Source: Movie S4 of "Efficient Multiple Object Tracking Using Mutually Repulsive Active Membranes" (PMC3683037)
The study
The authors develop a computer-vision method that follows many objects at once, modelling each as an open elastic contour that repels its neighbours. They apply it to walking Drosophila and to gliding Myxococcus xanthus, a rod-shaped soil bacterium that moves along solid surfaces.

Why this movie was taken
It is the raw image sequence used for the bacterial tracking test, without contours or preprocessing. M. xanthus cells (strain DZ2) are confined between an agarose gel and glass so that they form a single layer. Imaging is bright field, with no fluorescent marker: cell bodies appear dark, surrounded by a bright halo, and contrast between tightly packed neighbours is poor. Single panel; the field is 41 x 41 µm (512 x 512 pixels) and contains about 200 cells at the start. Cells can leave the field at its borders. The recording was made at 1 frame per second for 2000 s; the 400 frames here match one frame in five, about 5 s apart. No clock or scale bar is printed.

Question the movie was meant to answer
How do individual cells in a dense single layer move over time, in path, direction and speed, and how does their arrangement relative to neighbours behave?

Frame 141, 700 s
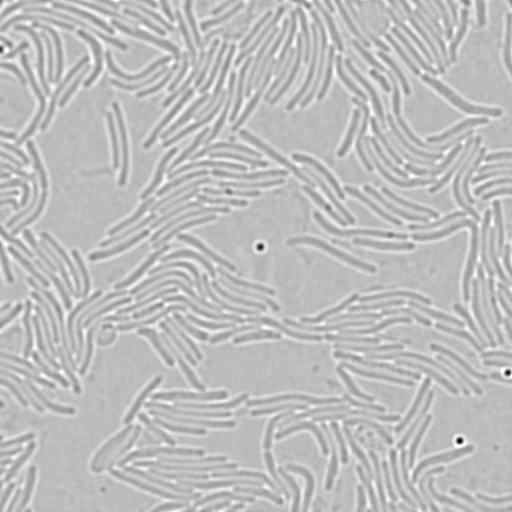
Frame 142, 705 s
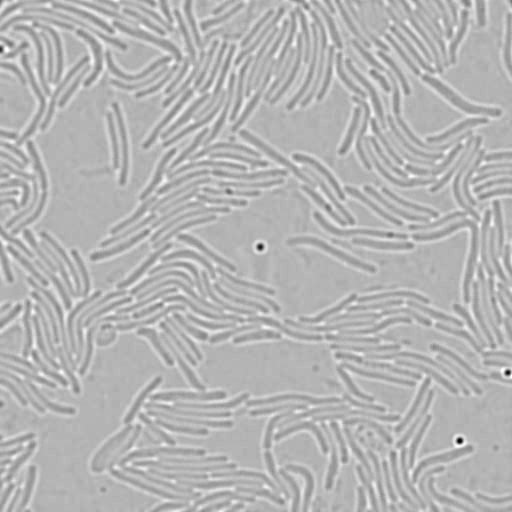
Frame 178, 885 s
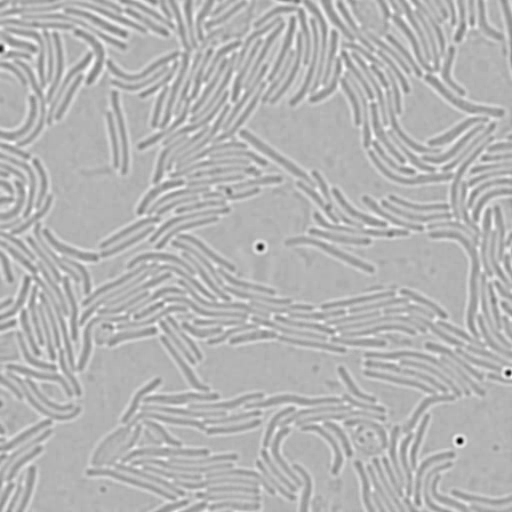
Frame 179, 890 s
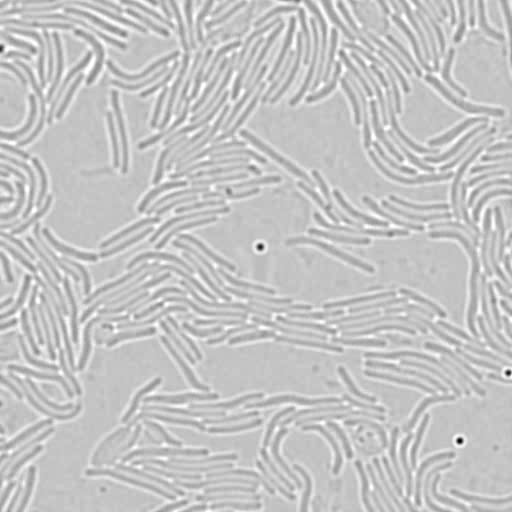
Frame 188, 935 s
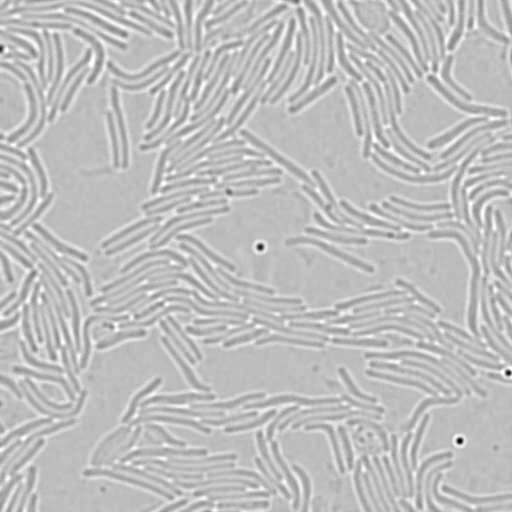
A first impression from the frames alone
A previously near-static rod bulges abruptly at one pole and becomes a pale sac. Seen: the rod keeps almost the same place from 0 s to about 555 s. Its free pole then rounds within about 5 s, and the body becomes a spindle and finally a sac about 3-4 µm long. Adjacent rods stay rod-shaped. Established knowledge: loss of wall integrity makes turgid rods balloon, and M. xanthus can also be harmed by toxins delivered by contact between cells. A pale swollen body does not look like a refractile spore. Inference: local wall failure at a pole, possibly spontaneous, from mechanical stress, phototoxicity or neighbour attack. The earlier immobility suggests the cell was already unwell.

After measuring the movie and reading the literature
One bacterium balloons from its tip and pales
In a crowded sheet of gliding soil bacteria, one nearly motionless rod (1 of about 205 cells) suddenly fades and swells at its free tip, and over the next few minutes the swelling runs along the cell and leaves a pale, soft sac that lasts to the end of the movie.

First the limits. This is one event in one cell of about 205, in one recording. No wall, membrane or viability marker, 1 s frames or control strain is available, so the cause cannot be tested.

The observation holds. A rod at the left edge of the lower raft lies almost still for over nine minutes; its free pole moves 0.22 µm from frame 20 to 112. Between 555 and 565 s that pole becomes a pale-centred bulb, its dark width going from 0.50 to 0.94 µm with no slow widening beforehand.

Two things then happen on different clocks. The whole body fades almost at once: segments far from the pole lose 7-10 grey levels within 15 s, while 64 static dark objects elsewhere change by 3.8 at most. The widening, in contrast, travels. The outer edge moves outward in order of distance from the pole at 16 of 16 positions, about 3.5 µm in 55 s, slowing later. The free end retracts about 0.9 µm. The result is a sac of about 3.4 x 2.3 µm, nearly as bright as bare agar, which is moulded by neighbours and still present at 1995 s.

Artefacts do not explain it: the bead, the sharpness and the controls are steady, and no second cell covers the pole.

The most economical reading is loss of wall integrity followed by relaxation into a spheroplast-like sac. That is inferred from shape. The cell-wide fading speaks against a strictly local defect; leakage or dilution throughout the cell began at about the same time. Bulge in seconds and swelling in minutes matches E. coli with damaged wall. The sudden, mouldable product resembles round cells in P. aeruginosa biofilms, most of which explode within a minute. In M. xanthus, toxins passed between kin also round cells, but only one strain is named here and the failing pole is free. Toxin, light, compression and spontaneous failure all remain open.

The idea that immobility marked an unwell cell is weak. Of 13 persistently still dark places, only this one became a sac.

Three or four pale bodies are present from frame 1. They may be earlier products, but nobody saw them form.

The paper does not report the event. Its tracked movie shows contour 174 staying straight as the pole swells, then collapsing to a point inside the sac, so users of such tracks may be counting a dead or dying cell among the slow ones.

Decisive tests: 1 s frames, wall and viability dyes, varied light, and strains lacking toxin delivery.

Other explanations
1. Focus change, drift, or splice: about 1%. Bead, sharpness and 64 static controls are stable.
2. A second cell over or under the pole: about 2%. None arrives, and no unchanged rod remains beneath.
3. Sporulation: under 2%. Product is pale, larger in footprint and soft; minutes, not hours.
4. Outer-membrane bleb with the wall intact: about 5%. The rod profile itself disappears.
5. Sudden permeabilisation or death of the whole cell, with polar swelling as a consequence: about 10%. For: the cell-wide fading at onset. Against: width doubles only at the pole and then spreads.
Triggers (compatible with the wall-failure reading; none is tested, and the movie does not rank them firmly): spontaneous failure, prophage or autolysin; mechanical stress under the gel; neighbour-delivered toxin (for: SitA3 and TsxE round M. xanthus cells; against: only one strain is named and the bulging pole is free, though a companion rod lies on the flank); light or a brightness step (for: the +19 step about 10 s before onset; against: 19 steps covering 13% of frames, a check, and none of 64 static controls changed comparably).
Earlier immobility as a sign of illness: counts against it as a specific warning. Of 13 persistently dark places over frames 40-112, only this one became a sac; the other 12 showed rods and no sac at sampled frames, though cell identity is secure for only about six of them.

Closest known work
Nearest: PMC4834629 (opened), P. aeruginosa rods become round in under 5-10 s by loss of wall integrity; 86% of round cells last under 60 s, some last longer and are moulded by neighbours. Same: sudden, undrugged rod-to-soft-round change in a motile layer. Differs: species; here the widening starts at a pole, takes minutes and does not burst in about 1,430 s.
PMC8372035 (opened): drug-treated E. coli bulge in seconds, swell in minutes, then lyse. Same kinetics; drug-induced and lytic.
PMC5562445 (opened): SitA3 causes rounding and lysis of M. xanthus target cells over 24 h. PMC5801462 (opened): T6SS effector TsxE rounds siblings lacking immunity. Same species and end shape; engineered mixtures, and no seconds-scale pole-first transition in the passages read.
PMC3721248 (opened): outer-membrane tubes and vesicles in M. xanthus; no ballooning in the passages read.
PMC3869158, PMC7991099: abstract openings only.
Left as new: timing and course of one such conversion in an untreated M. xanthus layer (polar onset, cell-wide fading, widening front, persistence).

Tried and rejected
My earlier statement that paling simply advances from the pole was wrong as worded: fading starts along the whole cell within 5-15 s; it is the widening that advances. The intensity-threshold front (0.95, with stations out of order) is replaced by the edge-position front. The first fading controls were contaminated or too few; replaced by 64 static objects. Automatic search for other events: 1,656 hits, swamped by gliding, so it says nothing about frequency. Automatic sac outlines fail where neighbours touch. Nearest-neighbour distance missed the pale flank rod and was dropped. One pale patch at top centre was too ambiguous to count. Ten literature searches found no description of this event in M. xanthus, but they match titles and abstracts only.

